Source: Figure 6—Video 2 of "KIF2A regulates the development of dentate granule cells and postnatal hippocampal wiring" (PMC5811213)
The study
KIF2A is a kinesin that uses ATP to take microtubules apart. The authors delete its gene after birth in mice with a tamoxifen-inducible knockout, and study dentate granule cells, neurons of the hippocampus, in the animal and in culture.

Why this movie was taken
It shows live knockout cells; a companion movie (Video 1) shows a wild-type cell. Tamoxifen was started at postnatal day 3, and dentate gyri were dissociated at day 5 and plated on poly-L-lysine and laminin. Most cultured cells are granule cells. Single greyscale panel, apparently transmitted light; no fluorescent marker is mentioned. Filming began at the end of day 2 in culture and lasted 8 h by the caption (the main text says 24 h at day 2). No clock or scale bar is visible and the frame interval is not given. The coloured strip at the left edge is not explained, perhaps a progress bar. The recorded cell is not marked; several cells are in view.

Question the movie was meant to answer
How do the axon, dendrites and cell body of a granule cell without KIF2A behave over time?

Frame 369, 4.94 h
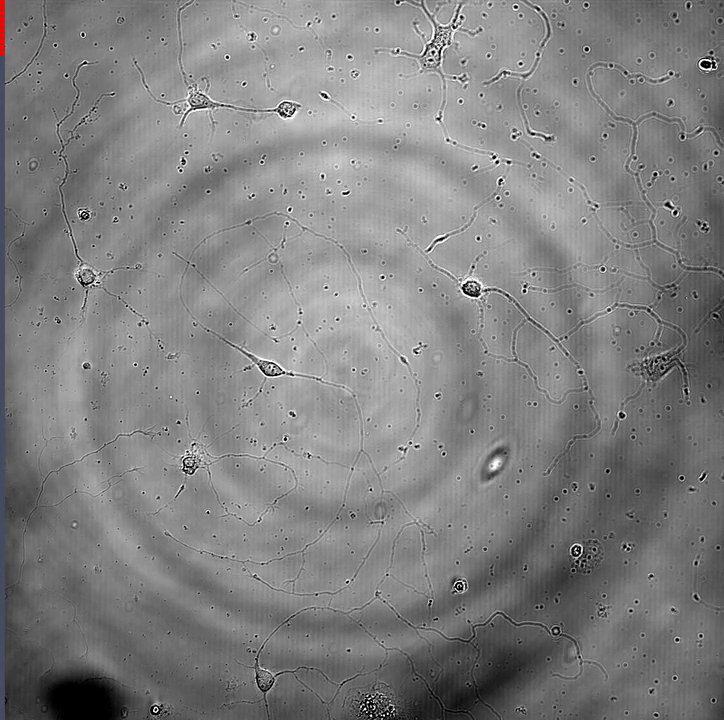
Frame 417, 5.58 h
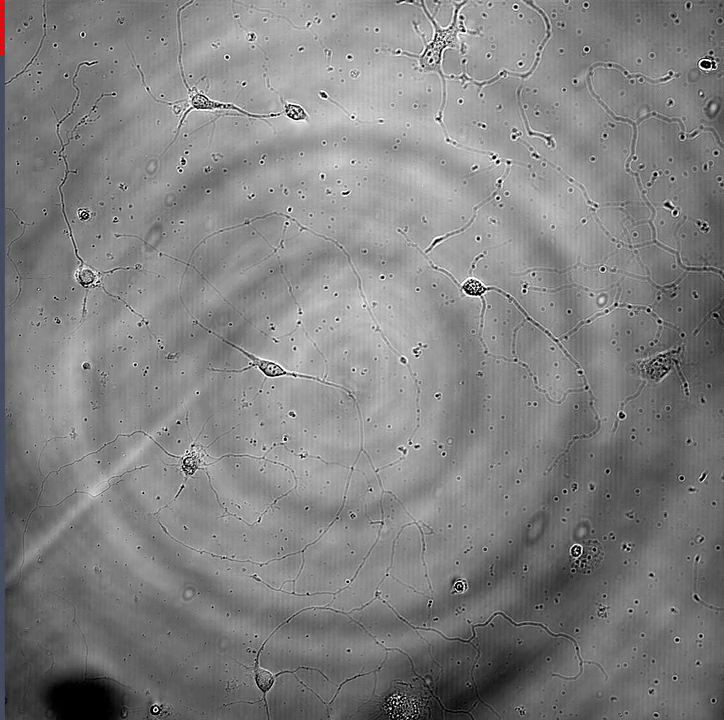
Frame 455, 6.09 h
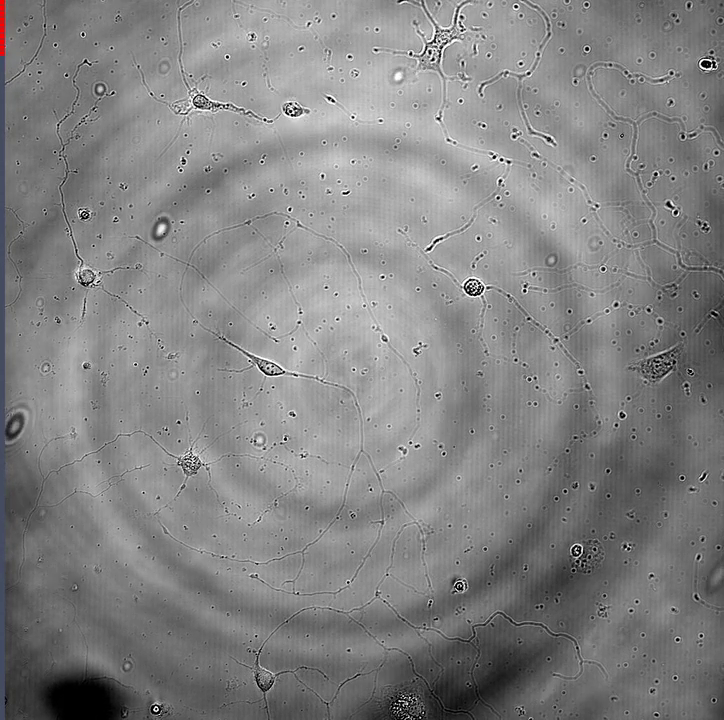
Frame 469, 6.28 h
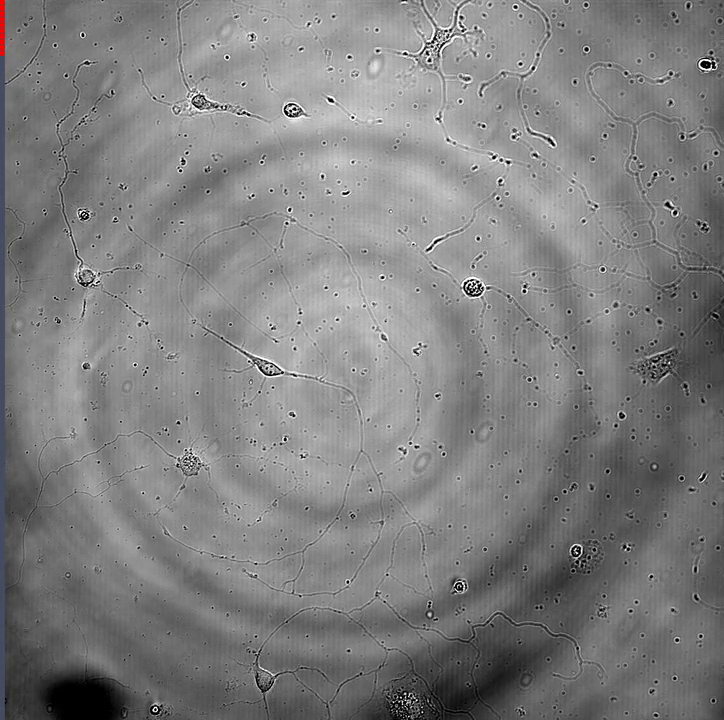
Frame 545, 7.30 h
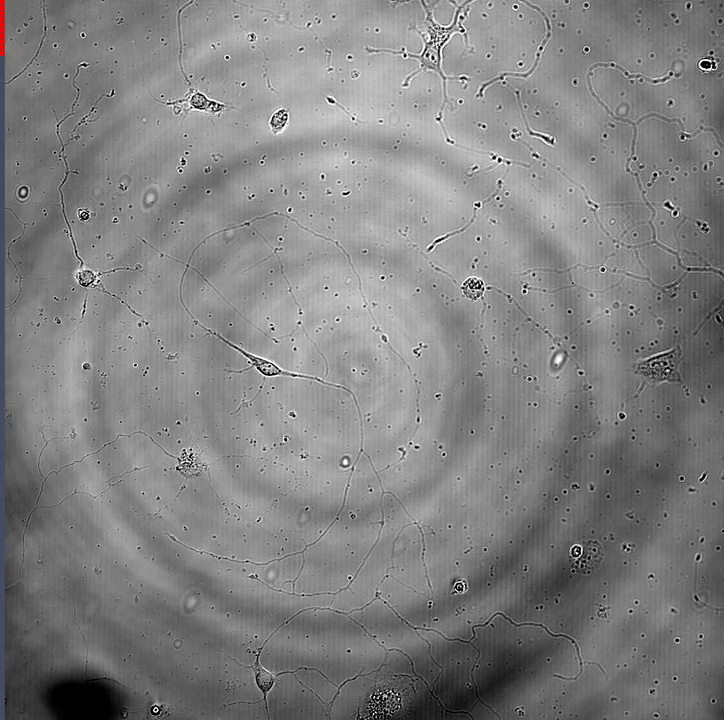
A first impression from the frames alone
A field-wide transition near 6 h, with death in some cells and sublethal responses in survivors. Seen: within about 5.5-6.1 h neurites of three cells bead or break up. In the same period the surviving spindle-shaped neuron's hooked twig loses nearly two cell-body lengths, the swelling on its loop stops travelling, and the upper-left neuron's partner briefly rounds while its tether thins. Inference: one shared disturbance could give graded outcomes, from abrupt retraction to fragmentation, so the twig's collapse may be a stress response rather than ordinary turnover. The notes say the wild-type movie also shows a cell failing after about 6 h, which favours imaging or culture stress over genotype.

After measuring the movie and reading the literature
Four of eight neurons fail close together
In this sparse knockout culture, four of eight scored cells lose neurites between about 5.5 and 6.5 hours, two of them joined to each other, while the other four keep going, so there is a loose cluster of failures but no field-wide change.

The claim was that the whole field passes through a transition near 6 h, with deaths in some cells and milder responses in the rest. What cannot be tested comes first: there is no record of light, gas or medium, no viability or calcium signal, and one movie per genotype. Cause is therefore open.

What is seen is a cluster of failures in 4 of 8 scored cells. The right neuron's branch is smooth at 5.46 h and beaded at 5.51 h, and the rest of its arbor follows. That branch runs to the triangular cell and had separated at that cell's edge one image earlier; the triangular cell's other neurites bead or break by 5.9 h. My first draft missed this cell, and it counts against my earlier view that only two deaths coincided. The granular cell darkens from 5.7 h and is a remnant by 6.3 h. The upper-left neuron loses one process and survives.

The other four, spindle-shaped, left, bottom and top, do not fail. Their traced neurites give one event in 27 segments, at 6.72 h, though the detector missed the granular cell and is not sensitive. Slow changes in the top-right axon and the left cell's beading near 6 h also go against calling them untouched.

The milder responses are not supported as such. The twig had already grown and shortened once before any cell failed. The swelling had paused before, and was still moving at 5.8-6.05 h, though its final stop is its longest. The partner moves throughout.

Is the cluster more than chance? Four onsets give nominal p from 0.0007 to 0.006; counting the joined pair once gives 0.01 to 0.07. These onsets were picked after viewing, so the values are too favourable. All detector events lie after 5.7 h, but paths were traced on earlier images, which biases that way.

In the wild-type movie there is no fragmentation, but 1 of 3 main neurons declines late. The passages read in the paper do not mention failing cells, and its figures of this experiment show fixed, intact cells. Rapid beading and break-up is a known form of degeneration.

Shared slow stress (about 0.45) is slightly ahead of coincidence with one linked pair (about 0.38). The useful remainder is a caution: four of eight scored cells in this published field lose neurites during filming.

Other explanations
(a) Coincidence of ordinary cell-by-cell failure in a sparse young culture, with one joined pair failing together: about 0.38. For: triangular and right cells share the neurite that separated at 5.46 h and beaded at 5.51 h, so two of four failures may be one event; remaining clustering is weak (p 0.04-0.07). Against: no earlier detector events.
(b) Spread of injury between contacting cells as the main cause: about 0.07. For: the joined pair. Against: granular and upper-left cells show no contact with it, and the spindle-shaped neuron between survives. Order within the pair (separation first, then beading) is seen in one pair only; cause untested.
(c) KIF2A loss itself: about 0.07. For: fragmentation in the knockout movie only. Against: one movie per genotype, 8 and 3 cells; a wild-type neuron also declines.
(d) Focus, drift or splice artefact: about 0.03. Against: a check, and neighbours keep contrast.

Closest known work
PMC8534012 (opened, passages) is nearest: cultured cortical axons under hemin pass a latent phase, then break up quickly, in granular, retraction, swelling and transport patterns. Same: bead rows, granular fragments, abrupt loss. Differs: added toxin, 30-min frames. What is left as new: only that four cells in this published film do this at close times, and that one joined pair goes together. 
PMC4338060 (opened, passages): cultured granule cells extend and retract dendrites continually. Same as the twig; differs in wild type, later days. 
PMC6946540 (opened, passages): 8 h blue light lowers viability of cultured neurons. Differs: blue LED, population assay. 
PMC12465337 (opened, passages): introduction says sparse cultures are more vulnerable. Differs: human neurons, fluorescence, weeks. 
PMC8425962 (not opened, abstract only): zebrafish kif2a loss.

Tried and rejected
First reading (two deaths, ordinary coincidence, 0.65) was lowered after the triangular cell was measured. Box motility is swamped by passing debris. First twig threshold missed the tip, redone. Spindle process and arc contrast drift from 2.2-2.45 h, not used for onset; these early changes were also missed by the event detector. No travelling wave in segment times of the right cell. Shuffle results depend on which events are counted.

